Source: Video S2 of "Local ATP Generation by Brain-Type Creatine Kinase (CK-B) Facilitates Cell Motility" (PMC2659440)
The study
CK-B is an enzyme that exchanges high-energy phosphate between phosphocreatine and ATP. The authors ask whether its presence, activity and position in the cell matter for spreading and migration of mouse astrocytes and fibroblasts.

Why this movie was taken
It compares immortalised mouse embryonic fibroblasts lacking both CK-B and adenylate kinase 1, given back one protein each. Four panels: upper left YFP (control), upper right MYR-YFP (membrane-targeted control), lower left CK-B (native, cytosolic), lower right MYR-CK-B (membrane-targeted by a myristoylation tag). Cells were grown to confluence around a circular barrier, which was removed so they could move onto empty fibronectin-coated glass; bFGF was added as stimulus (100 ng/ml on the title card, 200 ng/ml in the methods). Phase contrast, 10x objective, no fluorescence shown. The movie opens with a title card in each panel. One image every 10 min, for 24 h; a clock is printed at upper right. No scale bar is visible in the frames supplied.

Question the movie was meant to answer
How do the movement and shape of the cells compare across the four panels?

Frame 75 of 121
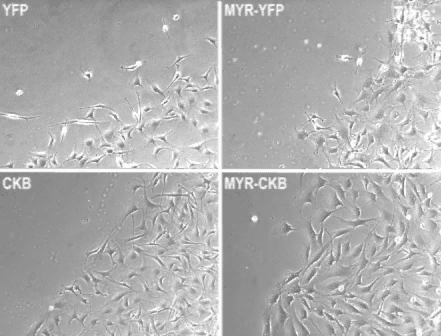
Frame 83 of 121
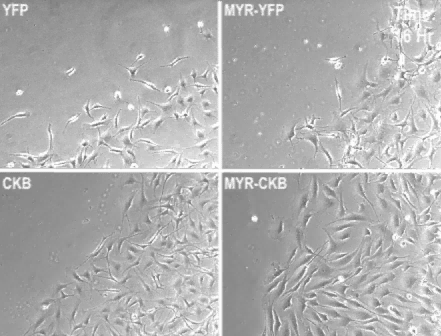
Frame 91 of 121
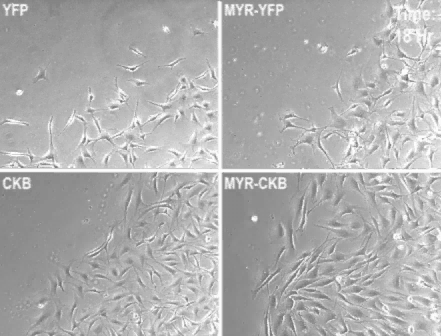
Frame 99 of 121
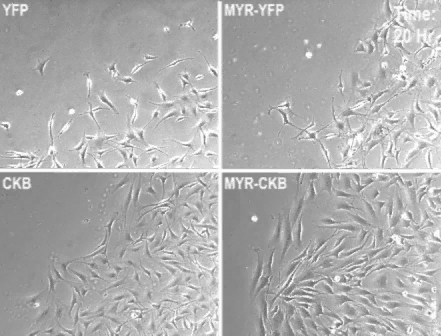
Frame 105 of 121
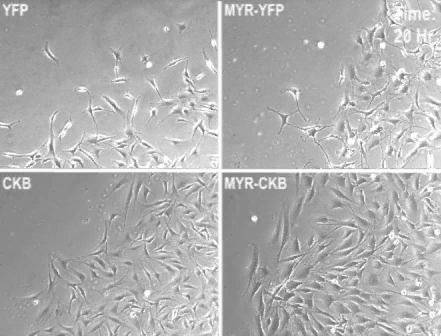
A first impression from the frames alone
The compact, bright cluster forms where the sheet's orientation pattern had converged hours earlier. Seen: by about 14 h, oblique streams from above and a fan of spindles from below meet at one place on the margin. The convergence lasts through 18-20 h. The cluster of short, crossing cells then appears just behind it (frames 105-112), and a very bright, thick spindle appears beside it at the end. Known: elongated cells behave as an active nematic, and in some cell sheets cells flow into comet-like or aster-like orientation defects and pile up there. Inference: the heap may be set by orientation geometry at the free edge rather than by random crowding or CK-B position. The notes describe the streams and the cluster separately but do not link them as pattern and consequence. There is one event in one field.

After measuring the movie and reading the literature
One cell heap where cell streams met
In one field of migrating mouse fibroblasts, a heap of cells built up where streams of long cells had been meeting for about five hours, but across all the fibroblast fields measured such meeting points became crowded no more often than random places did.

The test that the idea most needs came out against it. If converging cell orientations decide where fibroblasts heap up, lasting comet-like (+1/2) orientation defects should become crowded more often than other places. Across 12 fibroblast panels of three movies, 1 of 39 did so (the event reported here), 2.6%, against 2.4% of random tracks and 2 of 41 defects of the opposite kind. This is a weak negative: most panels are sparse, and contrast stands in for cell number. Tests for height, contractility and replicate dense fields cannot be run on these files.

What is seen in the one event is sound. In the MYR-CK-B sheet an orientation defect sits at the lower shoulder from frame 77 to 114, found at three smoothing scales. The convergence at 14 h, which the first reader joined to it, is a separate or displaced one: the core jumps about 20 px between frames 76 and 78. At the core, contrast climbs from ordinary at frame 78 to near the top by frame 90 and the very top by frame 110. The fan cells behind it shorten and cross over frames 101-112. The heap thus builds gradually, without a clear delay. The bright spindle is a neighbouring marginal cell that brightens within one or two frames, and may be unrelated.

The likeliest account is a jam. In frames 100-118 cells behind the core move left about twice as fast as those ahead. But cells already slowed from behind to front at frames 66-76, so this difference does not begin with the lasting defect. Convergence at the core is unremarkable for the sheet. In the same panel another long-lived +1/2 defect stayed uncrowded, while a -1/2 defect gained as much contrast. Division is not excluded: the line nearly doubles in the first interval of Figure S1, though no rounded cell is seen in the heap.

The source paper pictures the end state in Figure 6A without comment, and the passages read do not discuss it. Nearest is PMC10019763, where 14 of 15 stationary +1/2 defects in confluent myoblasts led to bilayers. What remains as new is the place, just behind a free edge, in one event.

Verdict: the pattern and the heap are confirmed and coincide in one field. That one causes the other is untested and unsupported by the pooled count. Nothing here concerns CK-B.

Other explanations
1) Orientation defect sets the site (about 0.2). For: lasting defect at the site beforehand; heap is the largest hot spot (597 px area, 31 hot spots in 12 panels) and 5 px from the defect, where 11% of random sheet points fall within 9 px. Against: chance-level prediction. 2) Random crowding (about 0.2). For: 5.1% of random tracks in this panel end as high, and hot spots are common. Against: the heap's size. 3) Local division (about 0.1). For: Figure S1 shows MYR-CK-B cells near 180% of the start at 24 h, and division raises fibroblast density at imposed +1 defects in PMC10372565. Against: no rounded cell seen in the heap at frames 94-109, at low resolution. 4) Focus or display change (under 0.05): ranks are taken within each frame, and Figure 6A shows the same crowd. 5) Effect of membrane CK-B: not testable with one MYR-CK-B field without inhibitor; the MYR-CK-B panel with cyclocreatine is sparse.

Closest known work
Nearest: PMC10019763 (passages opened). In confluent C2C12 myoblasts 14 of 15 stationary +1/2 defects became crisscross bilayers after cells accumulated; it credits Elsdale's lung fibroblast work with placing multilayering at fixed frontiers between aligned domains. Same: lasting +1/2 defect, then accumulation of elongated cells. Differs: confluent interior, inflow from the head side, height shown; here a free edge, inflow mainly from behind, no height. PMC10372565 (passages opened): 3T6 fibroblast density rises at ridge-imposed +1 defects, attributed to division. It also cites accumulation of neural progenitors at +1/2 defects (Kawaguchi et al. 2017, not opened). PMC10112887 (not opened, abstract only): simulated extrusion linked to orientation defects. Left as new: only the location just behind a migrating free edge, in one event.

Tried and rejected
Prediction by lasting defects (18 frames or more): mean core contrast 0.49 early, 0.52 late for both +1/2 (n=39) and -1/2 (n=41). With a fixed rise-and-level rule chosen after seeing this event, +1/2 1 of 39, -1/2 2 of 41, random 2.4% and 1.4%; rises of 0.33 or more alone were 8 of 39 +1/2 against 12.6% of random, a small excess not accompanied by high final contrast. Of 12 lasting defects with late contrast 0.80 or more, the crops inspected show no second comparable heap; several are rounded cells or debris. Hot-spot distances to defects are not clearly better than random in YFP and CK-B panels, where 32% and 43% of points lie within 9 px. Core track of a check was on another defect in frames 62-76, so those values and the 60-74 flow row of a check are discarded. Tests needed but impossible here: confocal height, blebbistatin, dense YFP fields, replicate MYR-CK-B fields, original-resolution images. Contrast is only a proxy for crowding. Pixel size not determined.

